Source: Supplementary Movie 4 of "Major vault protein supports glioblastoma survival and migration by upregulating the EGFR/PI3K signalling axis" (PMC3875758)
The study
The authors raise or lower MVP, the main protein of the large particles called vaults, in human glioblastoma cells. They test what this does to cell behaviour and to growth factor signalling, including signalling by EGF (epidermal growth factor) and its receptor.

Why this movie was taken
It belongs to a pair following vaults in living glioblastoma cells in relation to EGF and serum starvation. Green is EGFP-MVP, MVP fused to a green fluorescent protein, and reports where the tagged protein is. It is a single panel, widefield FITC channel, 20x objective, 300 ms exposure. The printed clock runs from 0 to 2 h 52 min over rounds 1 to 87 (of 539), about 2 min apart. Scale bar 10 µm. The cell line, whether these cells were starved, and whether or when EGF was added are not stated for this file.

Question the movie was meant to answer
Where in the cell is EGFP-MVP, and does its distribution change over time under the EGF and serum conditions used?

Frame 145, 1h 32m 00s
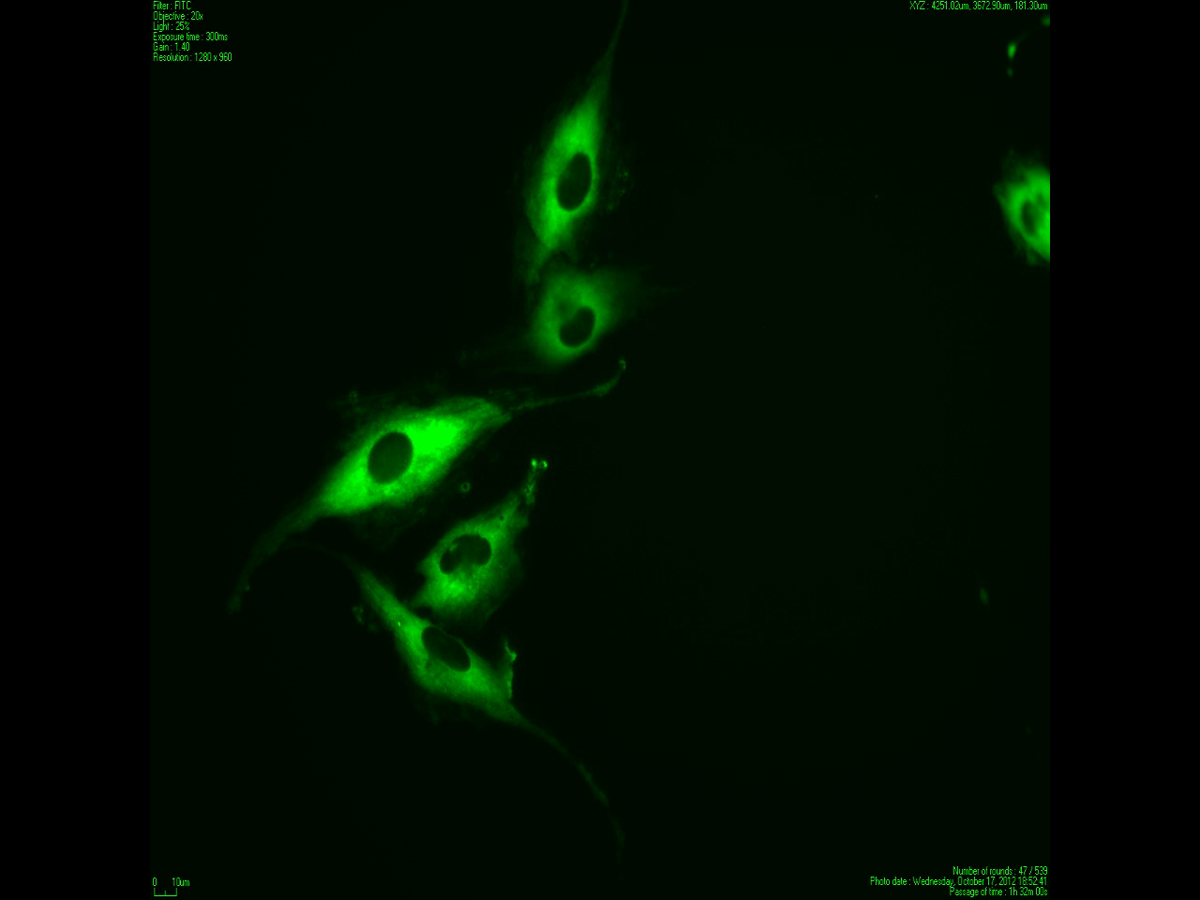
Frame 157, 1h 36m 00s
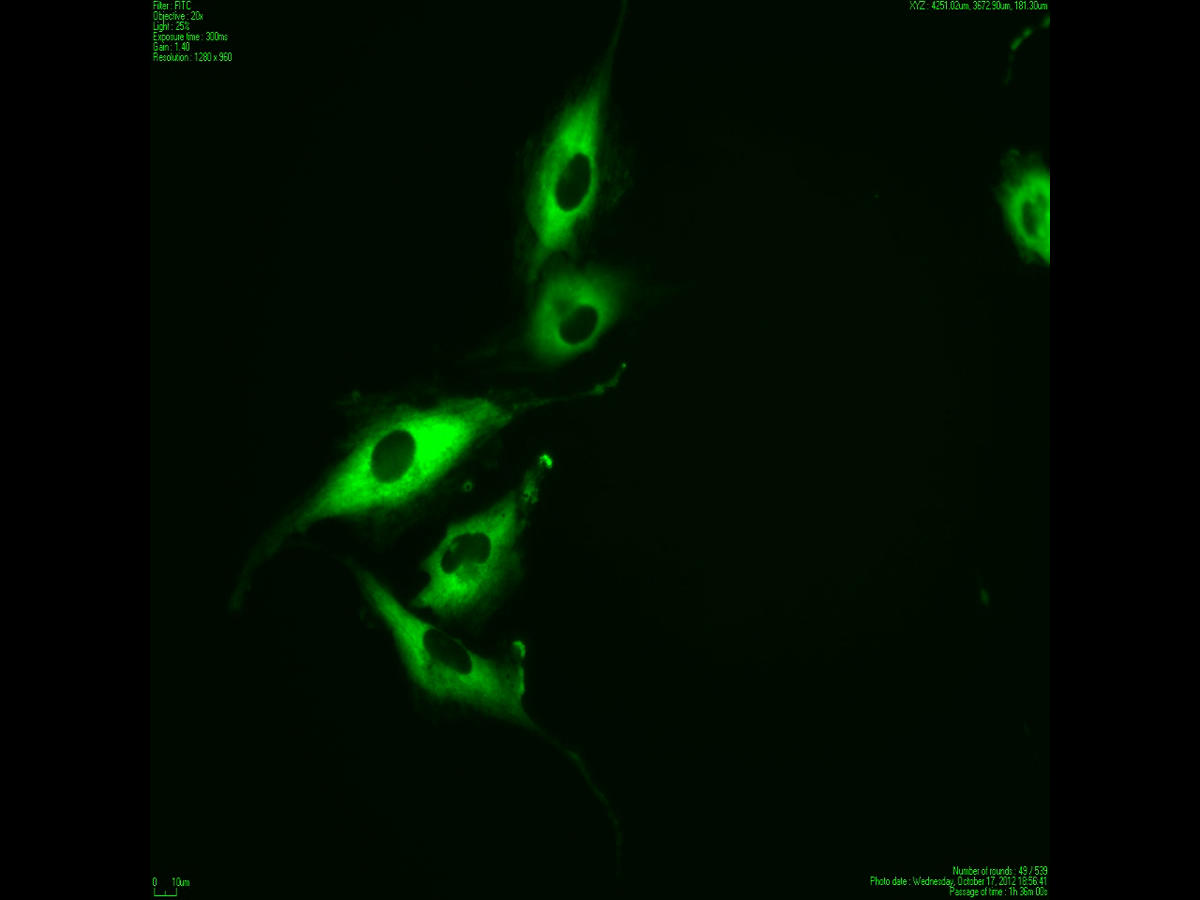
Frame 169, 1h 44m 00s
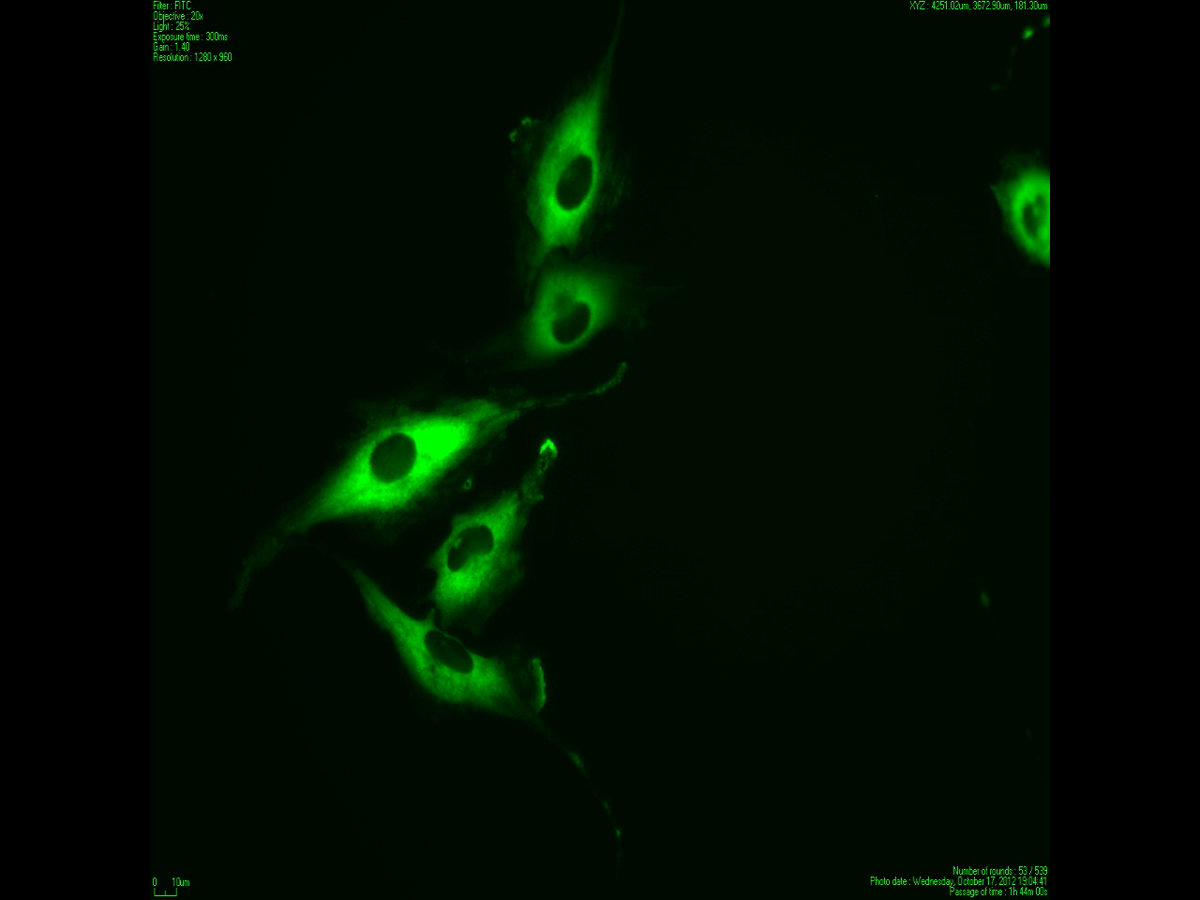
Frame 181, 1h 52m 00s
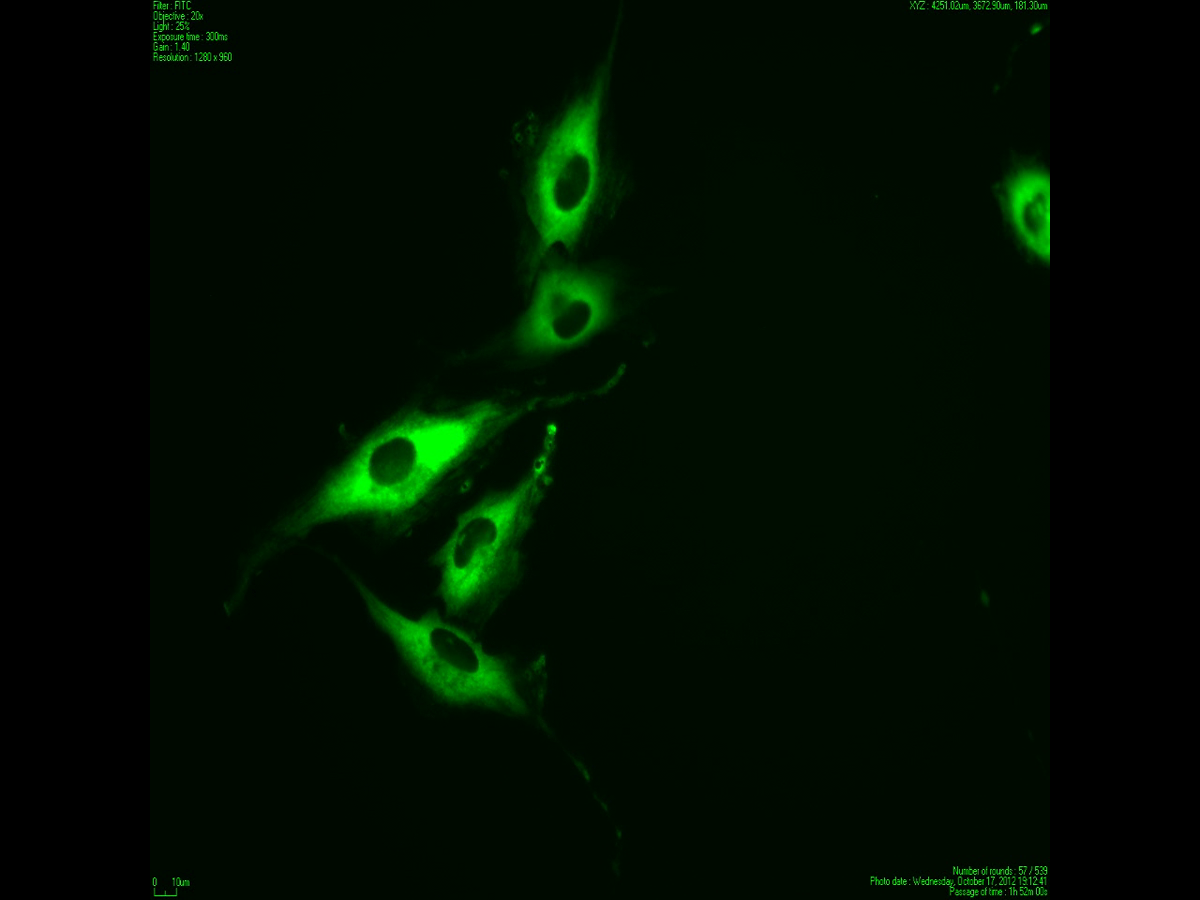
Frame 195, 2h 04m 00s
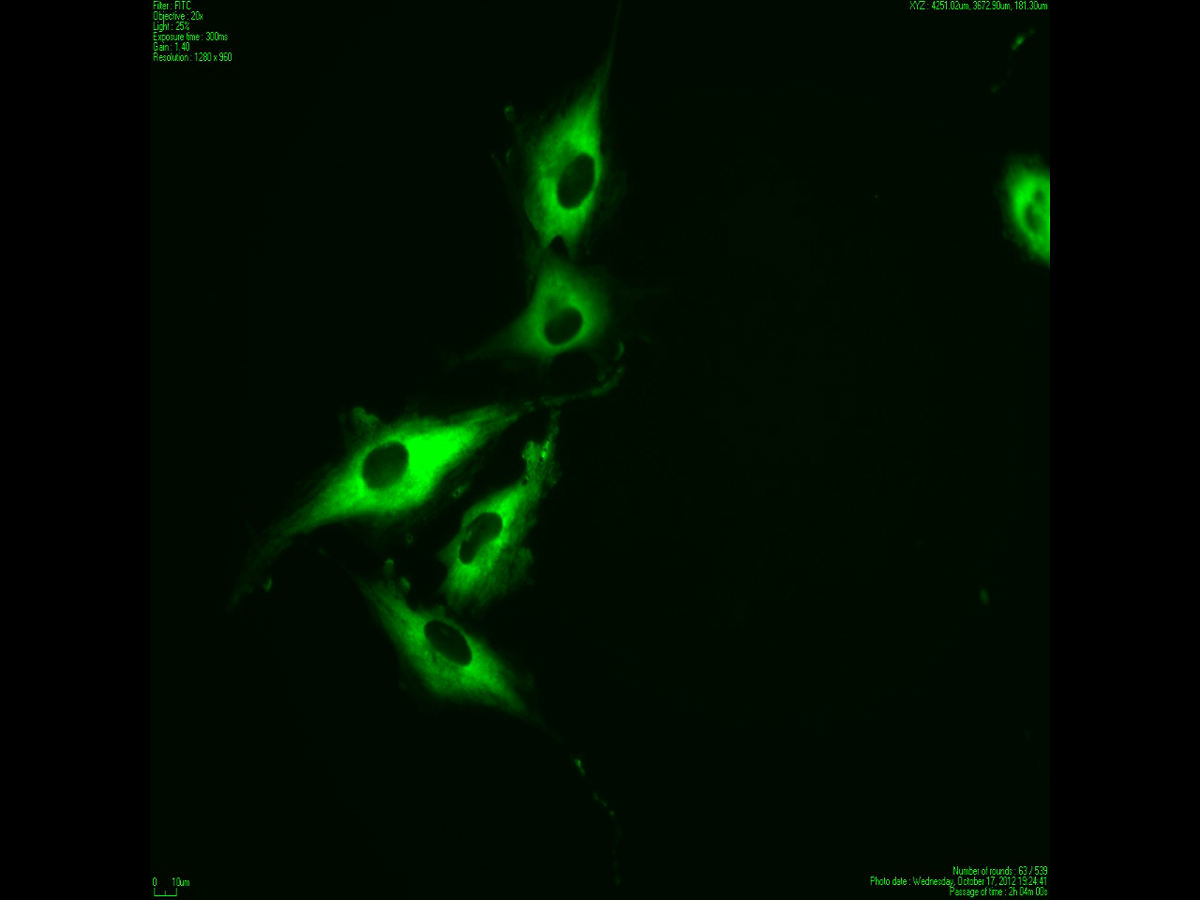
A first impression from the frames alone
MVP signal at a thin leading tip matches or exceeds that of the thick cell body. Seen: from about 1h32 to 2h00 the tip (two knobs, hook, arrowhead, small knob) is at least as bright as the same cell's perinuclear cytoplasm, while the stalk behind it is dimmer. Known: widefield signal scales roughly with fluorophore along the light path, so a tip with body-like concentration should be dimmer than the thicker body unless it is steeply folded or upright. From memory, earlier work placed vaults near leading edges and neurite tips. Inference: the passive-volume explanation used in the notes may not be enough, and MVP or vaults may be concentrated or trapped at the active tip. A tall vertical ruffle remains the main rival.

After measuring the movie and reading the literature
Vault protein glows at one ruffling cell tip
In one live glioblastoma cell the tagged vault protein lights up a small active tip about twice as strongly as typical cytoplasm and about as strongly as the brightest part of the cell body; the source paper already reports vaults at ruffling edges, and nothing in the film separates true concentration from a tall folded tip.

The test that would decide the first reader's interpretation, an MVP to volume-marker ratio or free EGFP at the tip, cannot be run on any file of this paper. What can be checked is the brightness, and that holds for the one tip described.

As the upper cell of the touching pair extends its process, the tip becomes knobs, a hook, then an arrowhead. Each round is held about six frames. In 11 of 11 rounds from frame 137 to 200 the tip is 1.9 to 2.8 times the median of the same cell's body. It reaches the brightest perinuclear zone in only 4 of 11, ranging from 0.73 to 1.15. The stalk is dimmer than the body. A few tip pixels are clipped in most rounds; in the unclipped round the ratio to median is 1.87 but the ratio to maximum is the lowest. In the last three of those rounds the tip may overlap a neighbour or be a different spot.

It is not a property of every thin end: two passive tails stay at 8 to 65 grey levels. Nor is it general. An edge spot equals the body maximum in only 2 of 6 cells here, and in 1 of 8 tracks of the sister movie, once. Spots above the body median are commoner, but most sister-movie bodies are clipped. My looser earlier count overstated this and is dropped.

The biology is in the source paper. It says vaults translocate to membrane subdomains and ruffling edges after EGF, citing this movie pair, and its confocal figure shows MVP in phalloidin-bright ruffles and at a cell tip. Bright spots exist from frame 1 and no EGF addition is marked, so the movie cannot link this tip to EGF. There is no actin channel, so calling it a ruffle is inference from shape.

Concentration or geometry? Light within 5 um of the tip rises about fourfold between frames 118 and 168 and lit area about threefold. Material flows in; cytoplasm alone could do that. Confocal rim spots as bright as the body need no enrichment, and that panel looks saturated. The rarity of a full match also leans toward geometry. I put geometry alone at about 62% and enrichment at 25 to 30% (inference).

Reported MVP at neurite tips, met here in a review and as titles, makes this unsurprising. What is left is one cell's ratio and a caution that the paper's translocation claim lacks a volume control.

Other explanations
1. True concentration or trapping (about 30%). For: the tip is narrow, so blur lowers its peak, yet it reaches the body maximum in 4 of 11 rounds; the tails are dim; the confocal Fig S6B shows rim spots about as bright as the body. Against: 7 of 11 rounds do not reach the body maximum; 4 of 6 main-movie cells never do; no volume marker; confocal equality needs only equal concentration, and that panel looks display-saturated; MVP covers only part of the actin rim.
2. Path length in a tall ruffle alone (about 62%). For: rapidly changing folded shapes; upright sheet-like ruffles are known (PMC8042924); rarity of a full match. Against: needs a local height near that of the thick body, not measurable here; simple folding of a fixed amount does not fit the rise in summed light.
3. Clipping, gain, bleaching or compression artefact (under 3%). Unclipped round 150 is still 1.87 times the median, though this is also the round with the weakest match to the maximum (0.73). Body median is stable, 85-93 over frames 125-181.
4. Overlap with the neighbour's process: possible at frames 187-200, not 131-168.
5. Aggregate or endosome: unlikely, since the bright shape changes each round; not excluded at 20x.

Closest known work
Nearest, opened: PMC3875758 (the source). Same reporter, same type of cell, and the claim that vaults go to ruffling edges. Left as new: only the tip/body ratio of one cell and the note that a volume control is missing.
PMC11855390 (review, opened): vaults at neurite tips with actin filaments, in lipid rafts, on microtubules, moving toward the plasma membrane; not these ruffles, no ratio.
PMC550661 (opened): its references name Herrmann 1999 (recombinant MVP targeted to neuritic tips of PC12 cells) and Kedersha and Rome 1990; Slesina 2006 is named in PMC11855390. These three are known here as titles only.
PMC3216873 (opened): no ruffle passage found. PMC8623820 (opened): MVP and migration, no ruffle localisation found.
PMC8042924 (opened): sheet-like dorsal ruffles, mean thickness 0.83 um, varying height; supports the geometry rival, no MVP.

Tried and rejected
Broad claim that most cells show it: withdrawn. My first spot finder (summarised) gave 42 of 44 main rounds, and 32 of 33 unclipped sister-movie cell-rounds, with an edge spot above a body median, but it assigned one spot to two cells and took light from bright neighbours; the stricter count is much lower. The sister-movie ratios up to 3.9 are dropped for the same reason. Clipping as the cause: rejected by round 150. All thin ends are bright: rejected by two tails. Folding of a fixed amount: not supported, though the measuring circle cuts the structure. Onset relative to EGF and main versus s006 as conditions: not testable (no labels; gains 1.40 and 1.70; clipping).

